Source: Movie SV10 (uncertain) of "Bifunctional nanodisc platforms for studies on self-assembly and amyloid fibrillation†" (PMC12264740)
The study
The authors mix human amylin (hIAPP), a 37-residue peptide that forms amyloid, with lipid nanodiscs (DMPC:DMPG 4:1, about 10 nm) held by either a peptide belt (4F) or a polymer belt (PMA), and test how each type affects amylin assembly.

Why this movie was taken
In the fibril series, aged hIAPP fibrils were incubated about 24 h with or without nanodiscs (here most likely 4F), precipitated, resuspended and deposited on mica. They were imaged by high-speed atomic force microscopy, with 5 µM hIAPP monomer added. There are no cells and no fluorescent markers; in HS-AFM images like this, brighter normally means higher above the surface. Single panel; printed clock 0 to 630 s; scale bar 500 nm. The moment of monomer addition is not stated.

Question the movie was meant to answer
What is on the surface after the incubation, and does it change over time when amylin monomer is supplied?

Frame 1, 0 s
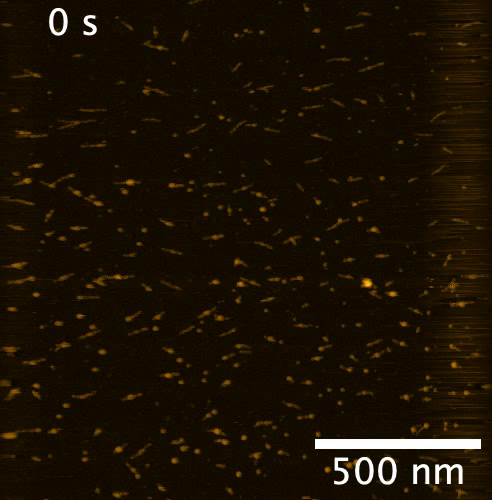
Human amylin is a 37-residue pancreatic hormone, co-secreted with insulin, whose monomers can stack into cross-β amyloid. A fibril normally grows when monomers dock onto its ends and adopt the fold already there, and in other amylin studies fibril sides can also seed new aggregates. Anionic lipid such as DMPG attracts the positively charged peptide, so nanodiscs can bind it and either divert or promote assembly. The 4F belt is itself an amphipathic helical peptide and might interact with amylin directly. Here, material from aged fibrils, probably incubated with 4F nanodiscs, sits on mica while monomer is supplied, testing whether the ends can still elongate.

At 0 s the surface holds no long fibrils, only scattered rods, mostly about 40–90 nm long, and many compact particles roughly 20 nm across. The rods are probably short fibril pieces; the globules could be nanodiscs, with tip broadening enlarging them, or amylin oligomers, or peptide–lipid complexes. Many rods carry a taller globule at an end or along their length, suggesting that particles bind fibrils and might cap their growing ends, although chance overlap is possible. Micrometre-long fibrils are typical of aged amylin, so fragmentation or remodelling is plausible, but this frame cannot show when it occurred or whether nanodiscs caused it.

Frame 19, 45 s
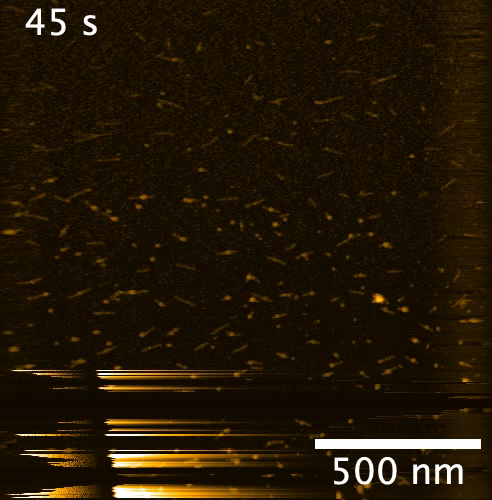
The fibril pieces neither grow nor shrink noticeably over these 45 s: the same rods and globules keep their lengths and spacing while the whole field drifts together. Several rods also keep the taller globule on their end or side from one scan to the next. That makes fleeting contact unlikely and fits stable binding, although two particles separately stuck to mica beside each other would look the same. A block on growth cannot be inferred yet, because monomer may not have arrived, and extension of only a few nanometres would be lost in tip blur.

In the 45 s scan, grain appears over the background and then abrupt streaks cross the lower part; these are scanning disturbances, not new amyloid, since rods remain visible beside and through them. The disturbance might mark injection of monomer. If so, the preceding scans are the baseline, and the test of whether these ends can elongate begins about now.

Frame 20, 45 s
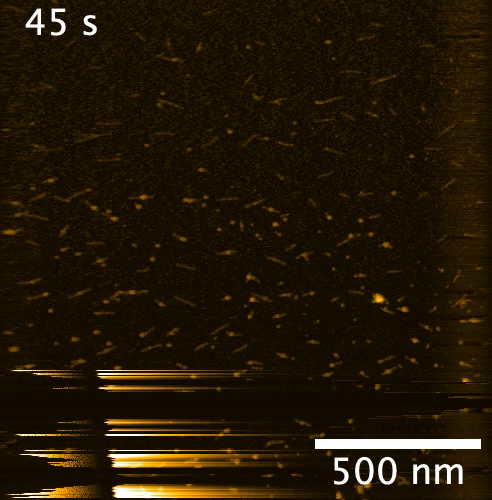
The fibril pieces and globules show no change here because no new time has been sampled. The clock still reads 45 s and even the irregular scan streaks recur identically, so this is the same scan shown twice. The matching rods and their attached globules therefore add nothing to the case for stable binding, and the lack of elongation says nothing yet about whether the fibril ends are blocked.

If monomer did enter during this disturbed scan, which remains a guess, it would still have to diffuse to the mica, dock onto an end and refold into the cross-β template. The next distinct scans are the first that could show this, either as rods lengthening from their ends or as new particles landing between them. Rods with a globule at an end can then be compared with bare ones, to test whether bound particles cap growth.

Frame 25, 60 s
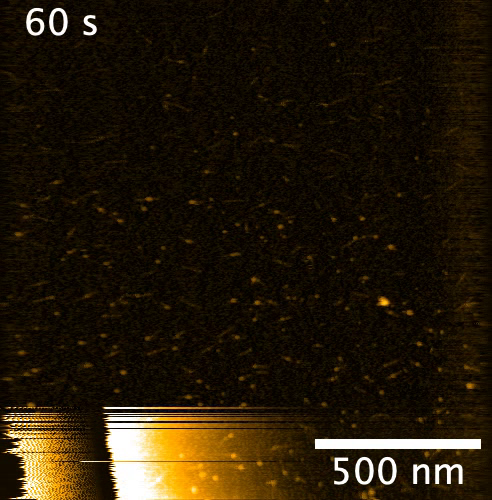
The fibril pieces have neither grown nor visibly broken up by 60 s. They look fainter, and some are almost lost in the grain, yet most can still be matched to rods at 45 s by position, angle and approximate length. Real dissolution would shorten rods or open gaps. Here the contrast drops across nearly the whole field, so the tip is probably tracking less well, with streaks still crossing the lower part.

The globules stay easier to see than the rods, which fits their standing higher off the mica. Several remain at the same rod ends, although the faintness of their partners makes this weak further support for lasting attachment.

No clear crop of new particles has landed between the rods. If monomer has entered, it has not yet produced visible assembly, but thin extensions or small oligomers could be hidden in this noise, so capping remains untested.

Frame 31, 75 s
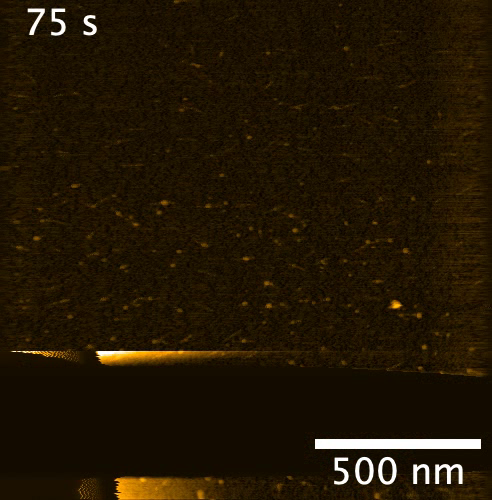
The fibril pieces still show no growth, breakage or loss wherever they can be followed at 75 s. Matching rods keep their approximate length and angle, including a bent piece that still carries its globule, and the tallest particle keeps its neighbours as the field drifts together. Rods remain fainter than globules, so additions of a few nanometres to an end could be missed.

The blank band across the lower field is not mica cleared of amyloid. It starts and stops abruptly, and particles reappear beneath it, so the tip probably lost the surface during those scan lines.

Because disturbance now spans the scans from 45 to 75 s, monomer could have been added at any point in this period, if it was added here at all. That makes my earlier placing of the baseline's end at about 45 s too precise. Unchanged rods therefore say little yet about capped ends: monomer may have had only seconds to reach them.

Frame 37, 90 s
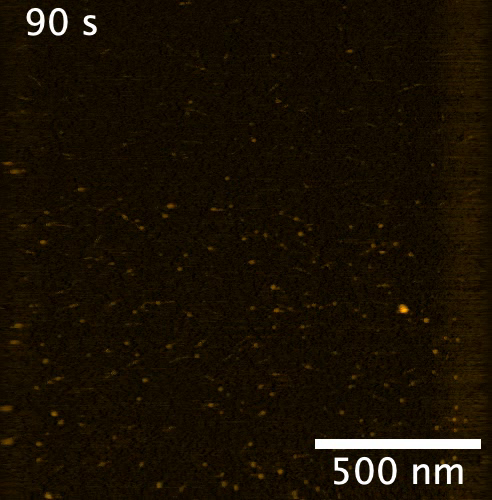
The fibril pieces still show no elongation at 90 s. The bent piece that carries a globule has a thin segment running a little under 50 nm past it, which was almost lost in noise at 75 s. The same segment, at about the same length, was already there from 0 to 45 s, so its return reflects clearer tracking, not monomer docking on its end. It also shows that this globule sits partway along the piece instead of at a tip, so not every globule contact caps an end.

Rods and globules again occupy the lower field, which confirms that the blank band was lost contact, not loss of amyloid. No widespread new deposit has formed between the matched particles; the smeared ones along the edge could be distorted by the scan turning there.

The disturbance is apparently over, but rods are fainter than before it, so the scans from 0 to 30 s remain the better reference for judging later growth.

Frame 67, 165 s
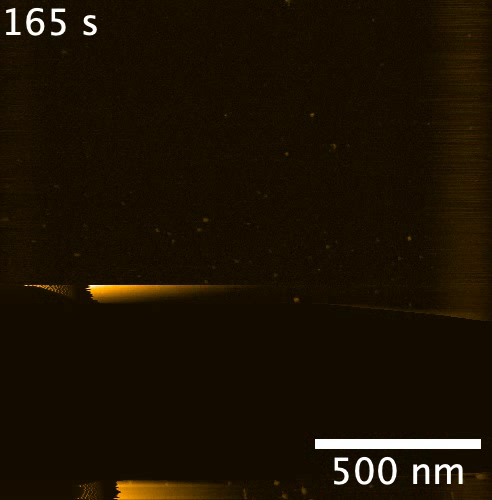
The fibril pieces show no elongation here; instead, they become progressively harder to trace. Between 90 and 150 s many thin rods turn broken and speckled, then nearly vanish, while many globules stay in the same arrangement. The segment beyond the bent piece's globule also breaks into faint specks.

Rods could be loosening from mica or coming apart, leaving the taller particles behind. A tip that no longer reaches down to the mica is at least as likely. Between 30 and 60 s low and tall particles had already lost similar amounts of height signal, and the tallest particle still keeps about nine-tenths of its own at 150 s. That is what missing only the lowest part of every object would produce, and low rods would be lost first. Rods reappearing with restored contact would favour this.

By 165 s familiar globules remain above an abrupt loss of tip contact, so the blank area does not mean amyloid was removed. This disturbance, beginning at 150 s, is much larger than the one at 45–75 s and is now the stronger candidate for monomer injection, so my earlier timing may be wrong. Capping may therefore still be untested.

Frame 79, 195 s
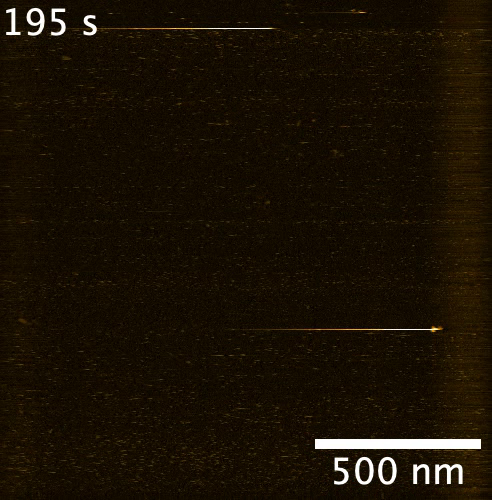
The fibril pieces do not come back into view, so whether they are still on the mica is now an open question. By 180 s the tip scans the whole field again without much noise, but it clearly picks up fewer than ten objects where nearly 60 were visible at 150 s. The tallest particle of the opening scans is still bound near one edge with most of its height signal, and a short rod is sharp at the opposite edge. The tip can therefore still trace material that stands high enough. A few familiar globules keep their arrangement but are faint. Low rods may have detached or been swept away, or the tip may now ride above them; these scans cannot separate the two.

The many short dashes at 195 s are not new fibrils, because they all lie along the scan direction. Most are probably feedback noise, though loose peptide or lipid particles briefly touching the tip could add some. The tallest particle is still there, so the disturbance did not clear everything from the mica. Growth remains untestable.

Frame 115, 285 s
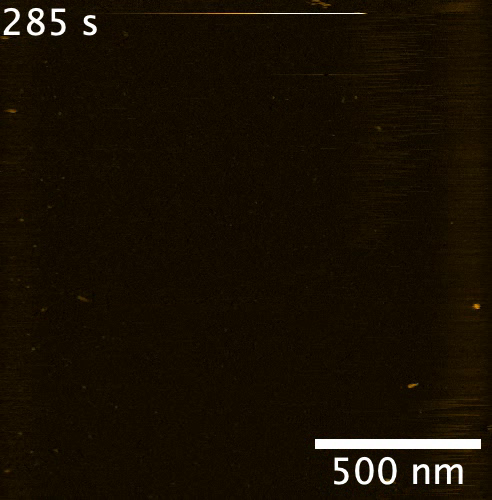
A few amyloid pieces are on the mica, and one of them may be growing. Near the upper edge a rod about 40 nm long is first clear at 210 s, at a site that looked empty at 180 s and was crossed by a streak at 195 s. By 255–270 s it reads about 60–70 nm. The 210 and 270 s scans are both quiet around it, so noise alone is a poor explanation. Monomer docking on an end would fit, at roughly 0.4 nm/s, and would mean monomer has arrived; a fragment joining its end is the alternative. Not every piece does this. A low rod near the left edge stays about 35–40 nm long from 210 to 285 s, and another near the lower right, first clear at 240 s, is still about 30–40 nm long at 285 s.

The speckle has gone by 285 s, confirming it as noise, yet the earlier crowd of rods has not returned. Detachment or sweeping by the tip remains plausible, but a tip riding above low rods would look much the same.

The tallest particle has two lobes at 210 s and one from 225 s. A piece probably detached or was pushed into its partner, although a change in tip shape is possible.

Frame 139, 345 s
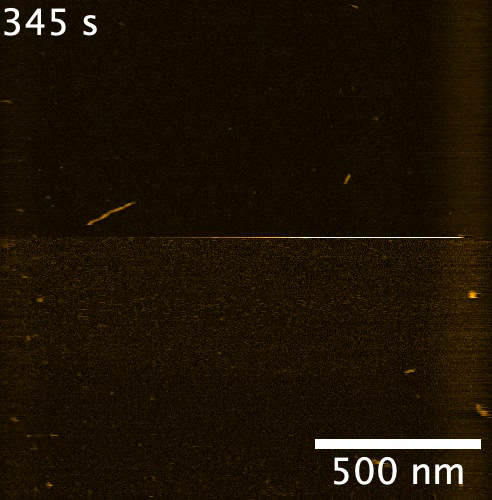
Preformed amyloid seems to be landing on the mica. A fibril about 150 nm long, longer than most of the starting rods, is absent at 315 s but present at full length at 330 s. Neighbouring faint particles were already visible, so its site was not simply hidden by noise. Growth there would require roughly 10 nm/s, or hundreds of amylin molecules docking within one scan, followed by a halt: the fibril is about the same length at 345 s. Capture of a fibril already floating in solution is far likelier, as seen when amylin monomer is added to seeds in other work [PMC7352471]. It gives about three times the height signal of the opening rods, while the tallest particle's signal has not risen, so it stands higher. It is therefore probably not one of those thin rods recaptured; its source is unknown.

A shorter piece, first glimpsed at 300 s, probably arrived the same way and stays about 35 nm long, as does the older rod nearer the lower right. The new fibril carries no obvious globule, so its ends offer a better growth test, though monomer exposure remains uncertain.

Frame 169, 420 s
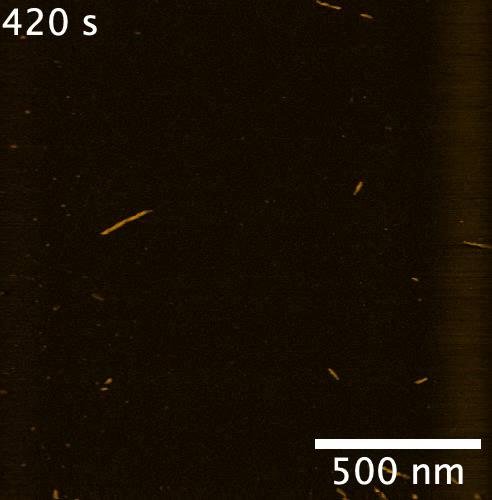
Short amyloid pieces keep collecting on the mica, while those already bound show no clear elongation. A thin fibril about 80 nm long is clear near the right edge at 360 s, at a site empty at 330 s. Near the lower left, a pair of small pieces occupies a site empty at 360 s; it is first glimpsed at 375 s and clear by 405 s. A rod near the lower right, first visible at 405 s, reads about 35–40 nm and then about 45 nm at 420 s. A few nanometres of growth are possible, but an older short piece above it also looks about 10 nm longer than at 360 s and everything is better traced, so tip blur is likelier. Appearing near full length fits capture from solution better than nucleation and growth on mica, although poor tracking at 375–390 s blurs the arrival times.

The captured long fibril is unchanged within about 10 nm. It looks beaded at 375–390 s but continuous at 420 s, so it did not break. Its ends carry no obvious globules, so if monomer is present, visible capping cannot explain its lack of growth; smaller bound molecules, an inactive end or too little free monomer could.

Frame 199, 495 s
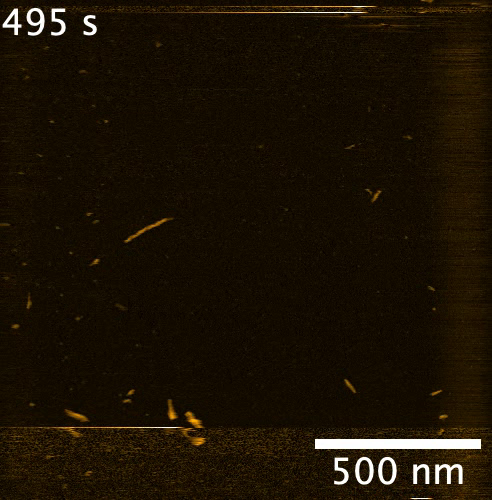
More amyloid pieces are collecting on the mica, and one short rod now seems to be elongating. The rod near the lower right, about 35–40 nm long at 405 s and 45 nm at 420 s, reads about 50 nm from 450 to 495 s. The long fibril gains nothing over the same scans, so tip blur does not easily explain it. Slow addition of monomer at an end, under 0.2 nm/s, would.

A short piece near the upper right is first visible at 465 s and still there at 495 s, and a rod to the left of the small pair is also first seen at 465 s. By 495 s a small piece lies beside the long fibril and two bulkier pieces sit to the right of the pair; these three sites looked empty at 465 s. Lost contact at 480 s hides how they arrived. Deposition of preformed fragments or clumps, or material shed by the tip, is likelier than growth of the bulky ones from monomer within 30 s.

The short rod farther right gains a second arm. A piece may have landed against it, or new amyloid may have been seeded on its side, as amylin fibrils can do in other work [PMC8591229]. By contrast, the pair becoming four at 465 s is a double-tip artefact: nearby rods double with the same offset, and the pair is single again at 495 s.

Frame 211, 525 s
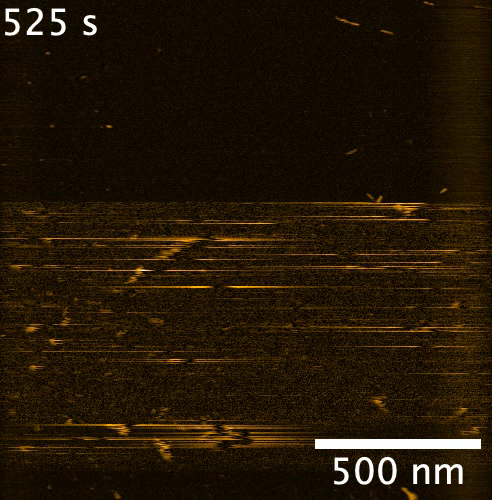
The fibril pieces stay bound, and some short ones now look longer as well as more numerous. By 510 s the bulky pieces, the V-shaped pair and the piece beside the long fibril are all still there, so their earlier arrival was real. Several pieces look thicker together, which fits a blunter tip. The piece beside the long fibril, however, goes from about 25 to at least 40 nm, while the long fibril itself does not lengthen, so blur alone is a poor explanation; growth at an end or a second fragment joining is possible. Another rod lies below the bulky group, but its site was obscured at 495 s, so it cannot be dated.

At 525 s the long fibril seems nearly twice as long, but its scan lines are jagged and displaced, and the bulky pieces are distorted too, so the tip is failing to track or dragging.

Two thin pieces lie in line at the upper edge with a gap of about 70 nm, as they have since 405 s. At 510 s a faint segment bridges the gap and another piece lies beyond, but both are gone at 525 s. Loosely held fragments or tip-borne material could do this; it is not a fibril breaking. A short piece newly visible beside the V probably landed from solution, though one scan is weak evidence.

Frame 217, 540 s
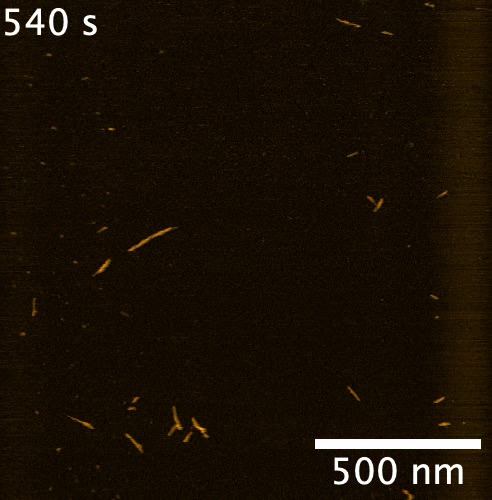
The amyloid pieces have stayed bound through the disturbance, and several short ones keep the extra length they appeared to gain. This scan has a sharp tip, yet the piece beside the long fibril still reads 50–60 nm against about 25 nm at 495 s, and the lower-right rod is about 55 nm against 35–40 nm at 405 s. Blur from a blunt tip therefore cannot account for all of it, and end growth from monomer is now likelier. The long fibril itself has gained nothing; its apparent doubling at 525 s came from displaced scan lines, with the separate short piece beside it falling nearly in line. So growth, if real, is uneven: some ends are active and others are not.

The bulky pieces resolve into groups of thin rods, the longest about 70–75 nm, meeting or nearly meeting at angles. Fragments landing together as a clump, or catching on one another at the mica, could produce this. New amyloid seeded on fibril sides could too, but no arm has been seen growing outward.

The piece beside the V persists, strengthening the case for capture. The two upper pieces keep their old gap of about 70 nm.

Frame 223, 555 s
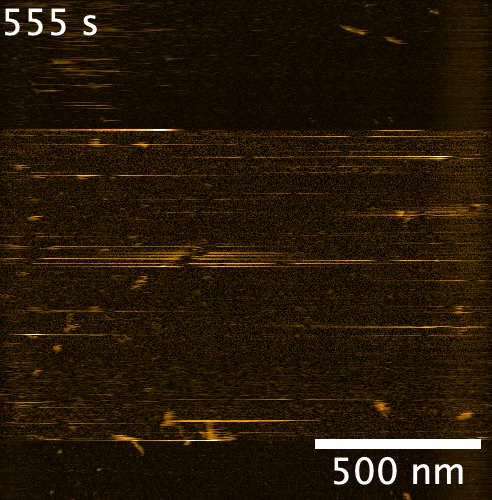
The amyloid pieces seem to stay where they were bound, although a new disturbance makes it impossible to test for growth. Across the middle of the scan, the V, the piece beside the long fibril, the small pair and the lower-right rods all appear shifted the same way by roughly 100 nm. Lines scanned before and after that band keep nearly the old registration. Detached fibrils would scatter, so the tip or sample was probably displaced briefly. The kinked shape at the band's lower edge is therefore likely two separate rods spliced together, not fusion or branching.

The long fibril's expected site shows an oblique dark gap between streaks. That fits reversed contrast from poor tracking, but dragging or loss cannot be excluded until a clean scan.

The two upper pieces keep their separation, as they have since 405 s. This disturbance might mark an injection, but several short pieces had probably lengthened before it, so monomer is more likely to have been present already; a second addition cannot be excluded.

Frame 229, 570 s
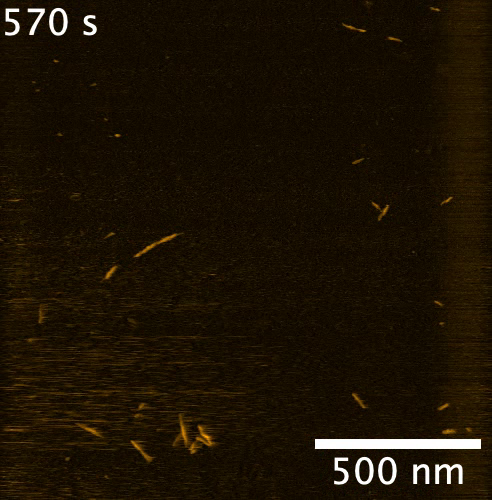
Amyloid in the angled group is growing. At 540 s its longest rod ended only a few nanometres beyond the point where a side arm joins it; by 570 s it runs roughly 30 nm past that junction, while the stretch above it keeps its length. A thin arm that was not there at 540 s now runs into the right-hand rod. A shared landmark cannot be shifted by tip blur, so monomer docking on the free end, at about 0.5–1 nm/s, is the likeliest cause of the extension. The new arm could be seeded on a neighbouring fibril or be a captured fragment. The V's longer arm is also growing through its junction, from about 44 to 53 nm, so the V is turning into a Y. If monomer docks at these ends, they are not blocked.

The long fibril is intact at its old site and no longer than before, so the dark gap at 555 s was a tracking fault and its own ends stay inactive. The V and the piece beside the long fibril return to their places, confirming that the 100 nm shift was not real movement. The kinked shape separates into two rods, each roughly 75–85 nm long, so no fusion occurred.

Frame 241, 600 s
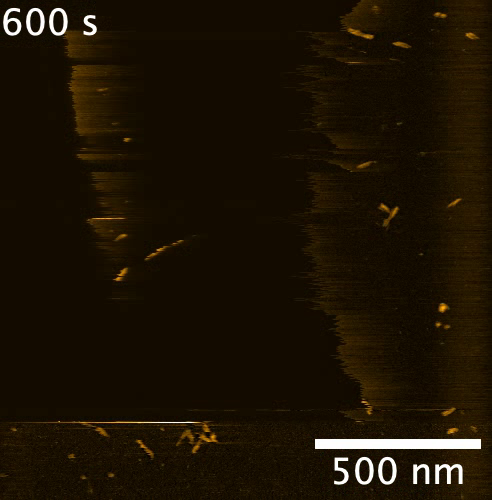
The angled group keeps its new growth, and the V continues to lengthen. At 585 s, with a tip about as sharp as at 540 s, the group's longest rod reads about 95 nm against 70–75 nm then, its side arm is longer, and the new arm crossing to the right-hand rod is clear. Gains that persist in a sharp scan favour end growth over better viewing. The V's long arm is now about 58 nm. Neighbouring rods to the left stay about the same length, and the long fibril is unchanged, so only some ends add amylin.

Small particles at 585 s, scattered mainly among rods on the left, could be nanodiscs, amylin oligomers or peptide–lipid debris. Some were probably just unmasked as streaking cleared. One particle probably joined a short piece near the right edge, which becomes a taller globule at 585 s and persists at 600 s.

By 600 s large dark areas reflect lost tip contact, not removal of amyloid. The V's thicker outline and the newly paired particles match a doubled tip, so its apparent 70 nm length needs a cleaner scan. A short piece near the upper right looks brighter, but it has been there since 465 s.

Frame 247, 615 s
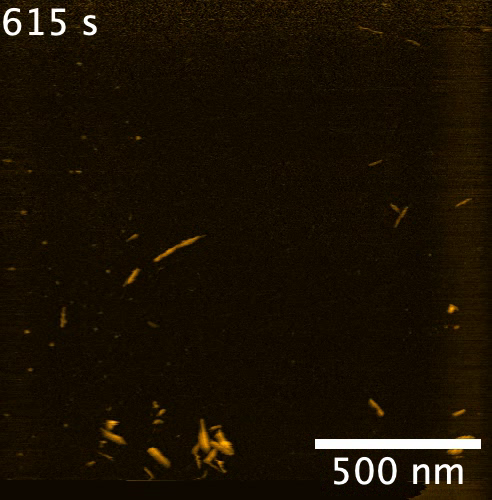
The V's long arm has grown well past its junction, making a clear Y. Its arms are thin again at 615 s, so the thickening at 600 s came from the tip, but the length did not revert: the long arm reads about 70–75 nm, against about 44 nm at 540 s. The stem below the junction has gone from roughly 15 nm to 45–50 nm, which places most of the growth at that end, at about 0.4 nm/s. Adding a few amylin molecules per nanometre, that is of the order of one or two monomers per second. The side arm lengthens little, so growth is uneven even within one small structure.

The long fibril is continuous again after the loss of contact and has not measurably elongated, with the short pieces beside it still bound. The upper-right short piece is still in place at its usual length, only fainter.

Rods low in the field now look much broader, and the angled group includes a tall wedge. Monomer coating fibril sides should also thicken the long fibril, which stays slim. Thin shapes at a similar offset below two broad rods point instead to a tip altered mid-scan, perhaps by picking up peptide or lipid. The wedge could include new amyloid, but it must persist under a sharper tip to count.

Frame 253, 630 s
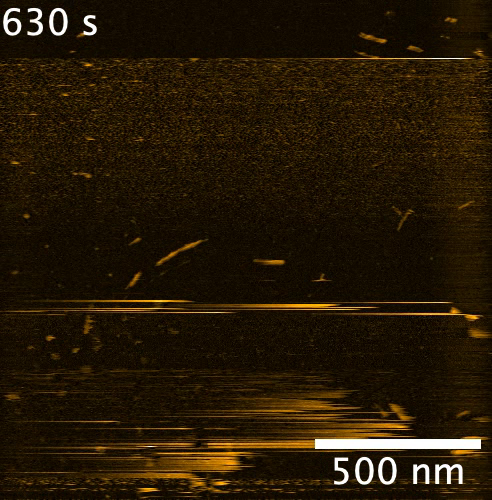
Amyloid is still growing at some ends as the movie closes. At 630 s the Y keeps its long stem, with the long arm about 75 nm, so its lengthening has now held through two clean scans. A short piece beside it, about 26–30 nm at 540 s, reads about 50 nm. The long fibril stays the same length to the end.

A bar about 90 nm long and a small T-shaped particle now lie on mica that was bare at 615 s. Growth to that length in one scan is implausible. They could be captured fragments, but the bar and the T's base follow the scan direction, so loose material dragged by the tip is at least as likely, and no later scan can decide.

Below the streaks, the short left rod, its neighbouring particles and the lower-right rod all shift together by about 70 nm, so the tip or sample jumped; they did not detach. Smearing hides the angled group, leaving its wedge unconfirmed.

Overall, the mica lost sight of most of its early rods, then gained other pieces, some captured whole and some lengthening where they lay. That argues against a complete block on fibril ends. With monomer timing and treatment uncertain, it cannot show how far nanodiscs slow growth.

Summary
Human amylin monomers can stack into cross-β fibrils that lengthen as monomers dock on their ends; anionic nanodiscs can bind the peptide and divert or promote this. At 0 s the mica carried short fibril pieces (mostly 40–90 nm) and compact globules, many touching rods. Matched rods showed no growth to 90 s. The rods faded through 150 s, and after lost tip contact at 165 s almost none were seen. Detachment or sweeping may contribute, but a tip no longer reaching down to the mica could hide low rods.

From 210 s other pieces appeared. A fibril about 150 nm long appeared at full length between 315 and 330 s, most likely captured from solution, and did not lengthen again to 630 s. Several short pieces did. A rod near the upper edge went from about 40 to 60–70 nm between 210 and 270 s, one at the lower right from 35–40 to about 55 nm between 405 and 540 s, and the long arm of a V from about 44 to 75 nm between 540 and 630 s, turning it into a Y. In an angled group, the longest rod extended past a fixed junction between 540 and 570 s and a new arm appeared. Apparent doubling at 525 s and the shift at 555 s were scanning faults.

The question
This movie answers the question in part. What the surface holds is fairly clear: at 0 s, short rods and globules, with no long fibrils; the globules' identity and the cause of the shortness are not shown. The surface does change: early rods go out of view, and from 210 s other amyloid is captured. Some of it then lengthens at roughly 0.1–1 nm/s, while the long fibril and several rods stay fixed. This fits supplied monomer adding to some ends and argues against a complete block. It cannot be tied firmly to the added monomer, because the time of addition is unknown. In an earlier seeding study without inhibitor, amylin seeds grew, and fibrils arriving from solution bound the stage and extended there [PMC7352471]. A companion movie of similar format starts with long bundled fibrils and also gathers amyloid, but its treatment is not stated, so effects cannot be assigned to nanodiscs.

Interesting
1. Only some ends grow (210–630 s). The V's stem gains about 30 nm beyond its junction while the long fibril, with no visible globule on its ends, gains nothing. Growth at the V is well supported by the fixed junction. The inactive fibril might have a different fold, be held flat on mica, or carry small bound molecules. Track many ends at known monomer concentrations, with and without nanodiscs.

2. The early rods disappear while later fibrils stay visible. The later long fibril gives about three times the height signal of the early rods. Early rods could be thinner and weakly held, or simply low enough for the tip to miss; confidence in true loss is low. Compare scanned with unscanned mica at several tip forces.

3. Later pieces form a V and angled groups (from 495 s). An arm absent at 540 s is present at 570 s. Fragments may stick together, or fibril sides may seed new amyloid, which kinetic work finds dominant for amylin [PMC8591229]. Confidence between these is low. Add labelled monomer to differently labelled fibrils: seeded arms would carry mainly the monomer's label, and captured fragments the fibrils' label.

